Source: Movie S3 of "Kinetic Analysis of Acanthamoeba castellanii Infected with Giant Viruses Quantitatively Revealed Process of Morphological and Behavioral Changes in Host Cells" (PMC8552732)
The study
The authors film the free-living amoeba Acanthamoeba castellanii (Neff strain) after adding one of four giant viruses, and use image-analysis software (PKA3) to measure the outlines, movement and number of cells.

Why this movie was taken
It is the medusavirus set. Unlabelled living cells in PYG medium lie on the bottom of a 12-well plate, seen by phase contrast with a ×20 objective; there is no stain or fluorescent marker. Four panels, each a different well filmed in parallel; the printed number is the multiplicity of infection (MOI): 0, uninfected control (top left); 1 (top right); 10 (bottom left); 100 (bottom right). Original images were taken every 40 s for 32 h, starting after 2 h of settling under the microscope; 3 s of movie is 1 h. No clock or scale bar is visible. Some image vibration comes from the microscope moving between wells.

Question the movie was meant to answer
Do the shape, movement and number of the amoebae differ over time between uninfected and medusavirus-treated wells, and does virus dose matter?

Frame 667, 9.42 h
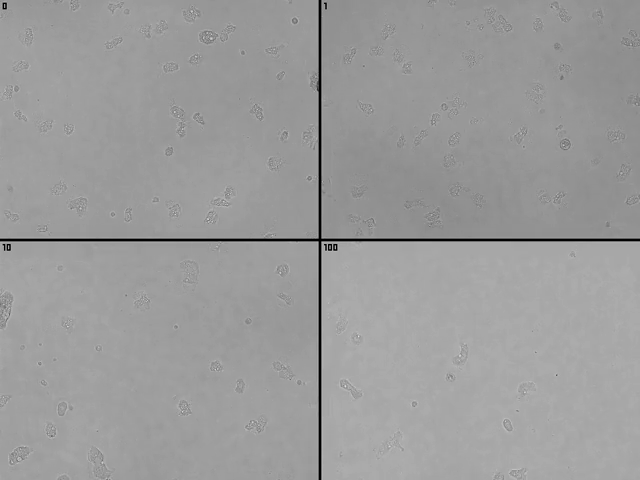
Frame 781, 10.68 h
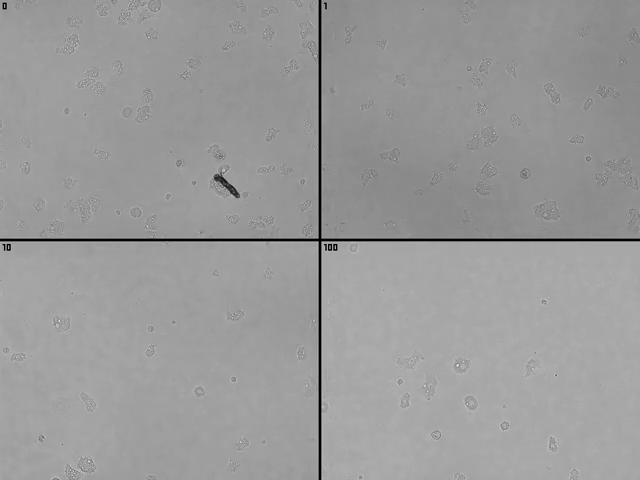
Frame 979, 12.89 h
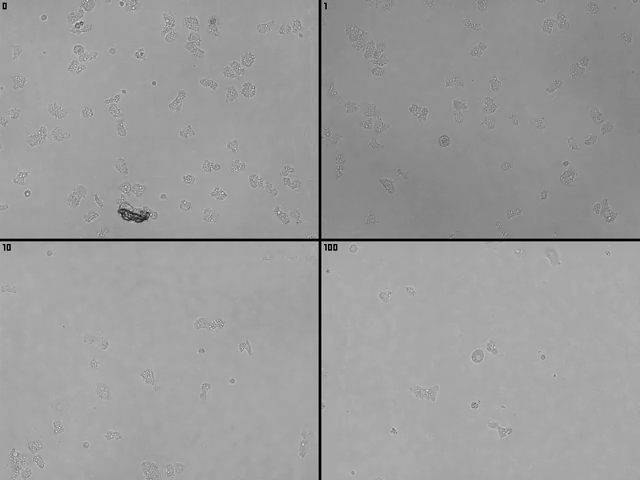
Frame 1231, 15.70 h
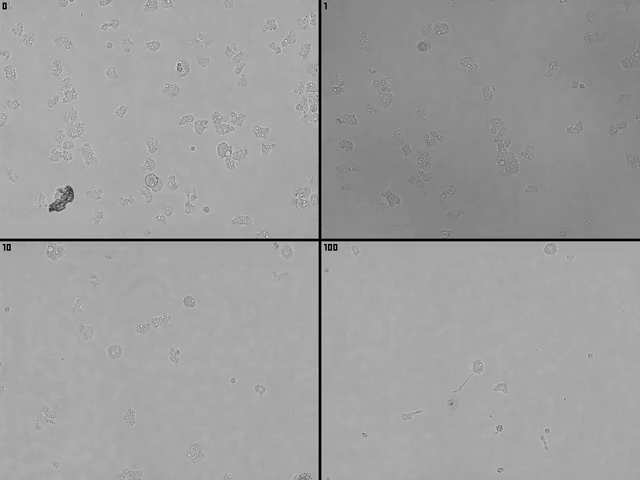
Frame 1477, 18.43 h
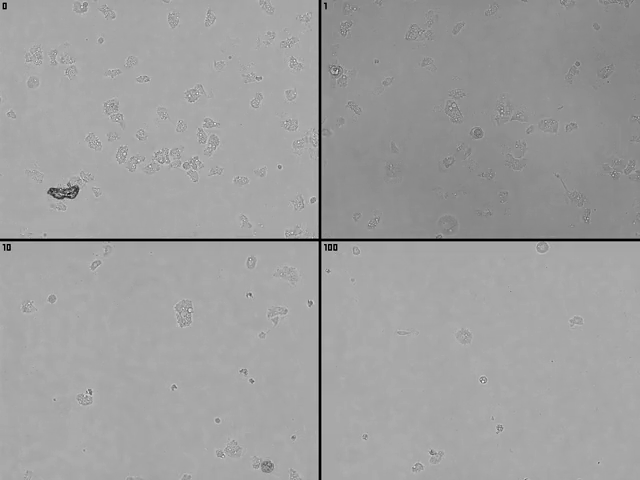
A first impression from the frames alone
Amoebae at MOI 1 seem to stop increasing in cover hours before they stop crawling. Notes: MOI 1 covers about 11-14% of the field all movie, yet its cells rearrange freely until about 17 h. Control cover rises from 14% to about 70%. MOI 1 matched the control at 9.4 h, so the split comes later, while MOI 1 cells are still lobed and motile. Established: medusavirus replicates in the host nucleus, and single-hit Poisson statistics leave about a third of cells uninfected at a true MOI of 1. Inference: infection may block the cell cycle before it affects the cytoskeleton. The lack of a regrowing uninfected fraction suggests a bystander effect, fast secondary spread or an effective dose above the nominal one.

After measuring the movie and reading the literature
Low-dose virus stalls amoeba growth before crawling
In one low-dose medusavirus well the amoebae gain ground for about half a day and then level off while still crawling as much as uninfected ones, something the source paper's own graphs already show.

The first reader noticed that amoebae given medusavirus at MOI 1 stop gaining ground before they stop crawling. What the movie cannot test comes first: divisions were not counted, infected cells carry no marker, and cell loss is unmeasured. The evidence is one well against one control well.

Within that limit the observation holds, with one correction. MOI 1 is not flat from the start. Its cover rises from 8-10% to about 13.5% of the field by 12-14 h and only then levels: log2 cover per hour is +0.095 at 4-13 h and -0.005 [-0.034, 0.019] at 13-24 h, while the control grows at +0.088 in the later window. Object number levels too, so shrinkage is a poor explanation. Darkening of the well does not account for it.

Movement was measured as chance-corrected overlap of cell masks 200 s apart. Between 12 and 18 h, MOI 1 cells move no less than control cells in 12 of 12 half-hour bins, while their share of control cover falls by 0.097 log2/h [0.036, 0.186]. Movement then declines to near rest. The delay itself is poorly fixed: fitted breaks differ by +2.0 h [-1.5, 7.0], and by -0.5 h [-5.0, 5.5] when control motion is subtracted. Behaviour is also not wholly normal at the plateau, since the paper's typical-cell share and diffusion coefficient are already slipping.

The pattern is not general. Of three other movies, pandoravirus shows it weakly (13 of 22 bins), Mimivirus shirakomae has no growth split at that time, and in kyotovirus movement falls first. Two nucleus-dependent viruses showing it and two others not is suggestive, but four wells cannot establish a link to nuclear replication.

If 37% of cells escaped infection for good and doubled at the control rate, net growth at 13-24 h would be +0.057 log2/h, above what is measured. A second round is the simplest reason, since first release is put at about 14 hpi. A bystander signal, a higher effective dose or balanced death are not excluded.

The observation is not new. Fig. 3 of the source paper plots both curves for this well. Its text names inhibition of division for all four viruses and states the dissociation for pandoravirus MOI 1. A later paper from the group says amoebae lose division early under medusavirus at MOI 100. What remains is an untested question about bystander cells.

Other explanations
1. Cells shrink, hiding growth. For: mean particle size falls late (Fig. 2). Against: object number is level too at 13-23 h, as in Fig. 3. 10%.
2. Net emigration or attachment. For: one field; cover swings by 13-14% around trend. Against: fluctuations lose memory within about 1 h, so a flat 10 h needs a flat neighbourhood. A well-scale gradient is not excluded. 10%.
3. Death or detachment balancing division. Not tested; the movie gives net growth only. Little debris seen before 17 h. 20%.
4. Bystander factor. Not tested. The authors mention a released factor for kyotovirus, citing a faustovirus study. 10%.
5. Effective dose above nominal. Titre is by TCID50 after 4 days. Against: MOI 1 grows about 1.4-fold by 12-18 h, while MOI 10 does not; but MOI 10 holds only about 20 objects. 10% as sole cause.
6. Darkening or focus artefact. Against: normalised curve is the same shape, and brightness is back at 167 by 22-24 h with cover still flat. 3%.

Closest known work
Nearest: PMC8552732 (opened), same wells and both curves; nothing new is left in the observation itself, only the order in words for medusavirus and the Poisson comparison.
PMC10100661 (opened): same group, medusavirus at MOI 100; number does not rise and 'the ability of A. castellanii to divide was considered to be almost lost from the early stage of infection'. Higher dose, focus on nuclei and vacuoles.
PMC6988830 (opened): kyotovirus and hokutovirus cultures grow like control, then are flat or falling from 12 hpi; but steps are already shorter by about 12 h, so not the same order.
PMC8557863 (opened): medusavirus RNA-seq, MOI 2.88; cites first release at about 14 hpi. No motility.
PMC6450098 (opened by search words): wells with 'delayed proliferation' used to isolate medusavirus. No time-lapse.
PMC8383183 (opened by search words): clandestinovirus encodes cyclin homologues; cell-cycle control proposed from genes.
PMC12724268, PMC11285858: seen in searches, not opened.

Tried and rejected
Lag from fitted breakpoints: not resolved in any of 4 movies, all intervals include zero. My first draft counted kyotovirus as a repeat; the bin test (0 of 22 bins with control-level motion at 13-24 h) and its earlier motion break removed it. Raw mask overlap: rises with crowding, replaced by a chance-corrected one. Object number in the control: fails after about 18 h as cells merge. Timing at MOI 10 and 100: too few objects (about 19 and 13). Counting divisions: not attempted at 200 s spacing. A run that timed out was repeated.

